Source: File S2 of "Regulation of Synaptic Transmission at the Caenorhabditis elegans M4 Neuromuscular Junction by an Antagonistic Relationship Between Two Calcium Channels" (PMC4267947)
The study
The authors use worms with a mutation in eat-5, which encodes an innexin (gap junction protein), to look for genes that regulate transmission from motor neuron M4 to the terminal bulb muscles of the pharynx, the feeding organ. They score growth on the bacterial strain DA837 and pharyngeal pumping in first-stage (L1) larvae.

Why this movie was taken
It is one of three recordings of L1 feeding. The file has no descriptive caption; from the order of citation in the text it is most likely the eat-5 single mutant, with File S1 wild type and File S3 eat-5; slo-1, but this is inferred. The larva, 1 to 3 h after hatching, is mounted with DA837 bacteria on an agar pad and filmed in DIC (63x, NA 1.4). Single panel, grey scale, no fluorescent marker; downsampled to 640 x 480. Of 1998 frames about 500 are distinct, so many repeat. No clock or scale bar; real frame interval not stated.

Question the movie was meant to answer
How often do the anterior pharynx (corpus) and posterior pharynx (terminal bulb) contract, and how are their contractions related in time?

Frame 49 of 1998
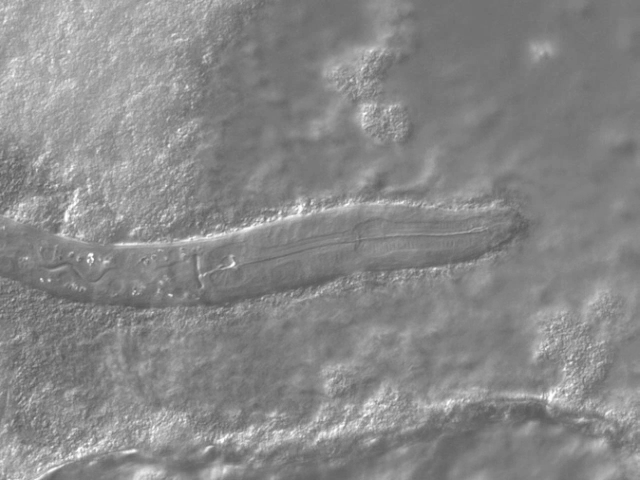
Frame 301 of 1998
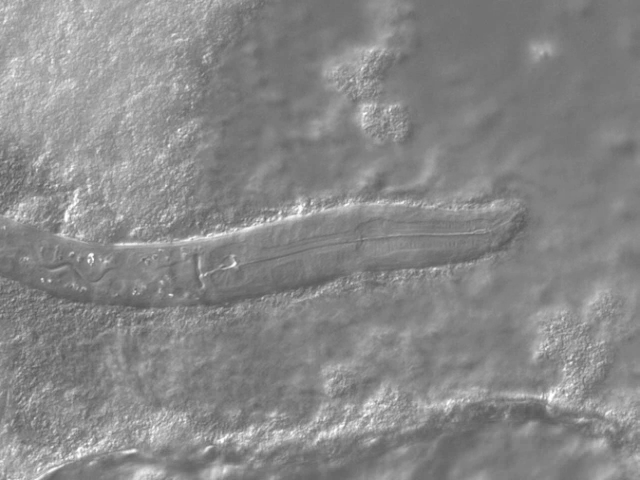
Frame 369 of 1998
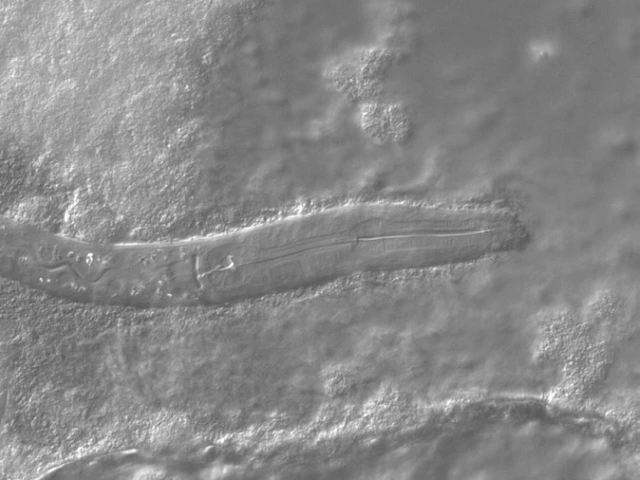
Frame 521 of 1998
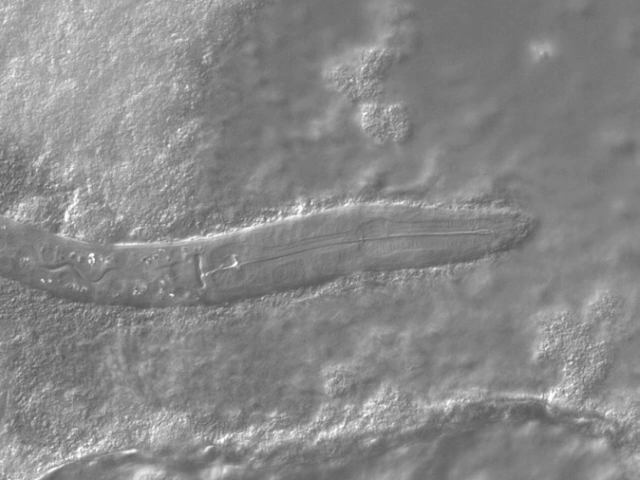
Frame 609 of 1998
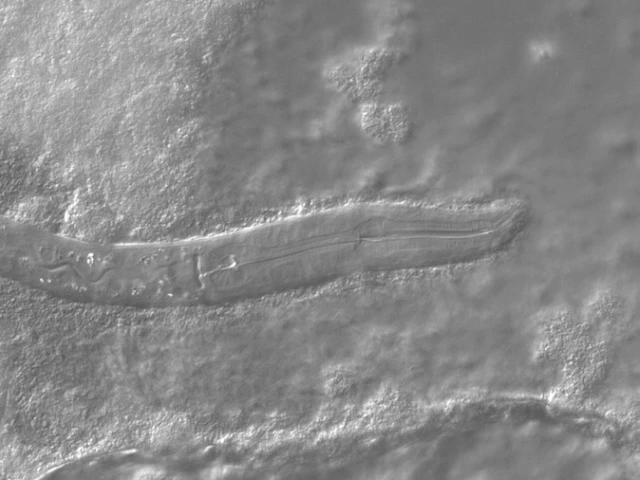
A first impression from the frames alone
The terminal bulb joins only corpus pumps that follow a longer-than-median rest. Seen, from the onsets in the notes: the four corpus pumps with a bulb contraction (85, 369, 1269, 1461) came 48, 36, 36 and 60 file frames after the previous pump, against a median of 28. Of 62 scorable intervals, 19 are 36 frames or longer, and all four coupled pumps fall among them. Random draw would give this about 0.7% of the time, but the threshold was chosen after seeing the data and there are only four events. The next corpus pump came after 28, 28, 32 and 24 frames. Rest is not sufficient: pumps after 56 or 64 frames (169, 1149, 1213) stayed in the corpus. Inference: the rear muscle, the front-back junction or M4 release may need recovery time, so a weak link passes excitation only when rested. Alternatively, a slow state may favour both long rests and M4 firing. Some long rests could hide a pump missed between images, since 56 is twice the median.

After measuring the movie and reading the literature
Rear pharynx joins in after longer front pauses
In one mutant worm larva with poorly linked front and rear feeding muscles, all four rear contractions came with front contractions after a longer-than-usual pause, and 11 of 14 did so in one larva of a related mutant, but the cause was not tested.

The cause was not tested here: that needs pacing at fixed intervals and M4 removal. What follows is an association in one larva of each of two genotypes.

In this eat-5 larva the front of the pharynx pumps regularly while the rear bulb rarely joins. Scoring the corpus lumen and the shift-corrected grinder in 500 distinct images gives 64 corpus pumps and the same four grinder contractions the first reader listed. All four follow an above-median interval, against 20 of 58 uncoupled pumps (p 0.019). The threshold-free rank test gives 0.011, and 0.03 after correcting for the best cut. Three results are weaker. A random rear event followed by the next corpus pump favours long intervals anyway, and against that null p is 0.045-0.068. Comparison with neighbouring pumps gives p 0.05, with one of four intervals shorter than its neighbours. And 15 of 19 long rests drew no rear response. The interval after coupled pumps is ordinary, and assuming a missed pump in every very long interval does not remove the association.

File S3, eat-5; slo-1, was not used to form the claim and agrees: 11 of 14 coupled against 8 of 27 uncoupled pumps follow an above-median interval (p 0.004). Part of this is a quick corpus pump that often follows a rear contraction, but the difference survives removing those and comparing neighbours. The length-biased null is not rejected there (p 0.44). Wild type couples near 1:1 and only shows that the grinder measure works; 7 of 95 to 16 of 86 rear pumps lacked a detected corpus pump, so sampling does miss some.

If rest lets a weak link conduct, the rear should follow the front. It clearly does in two of four events (369, 1461), is about simultaneous in one, and slightly leads in one (1265), by a fraction of an image. In S3 some rear contractions occur with the corpus closed. A slower independent or shared drive, or a slow state, fits slightly better, yet S3 coincidence exceeds chance (p 0.002), so the ends are not fully independent. M4 is an unlikely source in eat-5 alone, where the paper considers its synapse silent and egl-19 does not lower the rear rate. Recovery of a residual link remains possible, about one in five.

The paper reports asynchrony and mean rates; Figures 1-4 and the supplement show no interval analysis. The older eat-5 papers could not be read.

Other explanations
(1) Weak residual front-to-back link, or rear muscle, that needs rest: about 25%. For: front first at 369 and 1461; association in both movies. Against: rear slightly first at 1265 (one event, a fraction of an image); 15 of 19 long rests in S2 failed; S3 has rear-alone events. (2) Rear self-refractoriness with quick corpus pumps 12-20 frames after a rear contraction: contributes in S3 (logistic weight of time since last rear contraction 2.08 against 1.10 for interval), but the association survives removal and S2 rear events are too far apart; 10% as main cause. (3) Chance or post-hoc selection: 15%; four events, p 0.005-0.07, but an unseen movie agreed. (4) Missed pumps: 5%; wild type lacks a detected corpus pump for 7 of 95 to 16 of 86 rear pumps, so misses occur, but the association survives a stress test. Drift was real in the raw grinder trace but not in the four corrected events.

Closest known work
Nearest opened: PMC4267947 (source, read in part). Same animals and asynchrony; its remark that slowing the corpus weakly suppresses eat-5 is the closest statement. New here: only the pump-by-pump association with the preceding interval, one larva of each of two genotypes. PMC4791602 (opened, passages): with neurons silenced, stimulated muscle usually contracts the terminal bulb without the corpus; shows the regions dissociate, no interval rule, not eat-5. PMC4585839 (opened, passages): optically paced pharynx, grinder kymographs, egl-19 arrhythmia; not front-back coupling. Starich 1996 (PMC2120886) not in the open collection; Chiang 2006 not returned by search; Avery 1993 not searched for. An earlier report there cannot be excluded. Rate-dependent conduction failure in excitable tissue is a known kind (recalled, not tested).

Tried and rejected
Unregistered grinder difference drifted with body movement; replaced by shift-corrected residual. Dependence on the 36-frame cut: survives correction (0.03). Slow-state drift: not excluded in S2 (p 0.05), survives in S3. Rear self-refractoriness in S3: survives. Missed-pump stress test and next-interval control. Second S3 corpus score too noisy, unused. Independent random rear firing rejected by coincidence in S3 (0.002), not in S2 (0.13). My earlier remark that the reader undercounted long intervals is withdrawn: the count depends on the picker. No clock exists, so times stay in file frames.

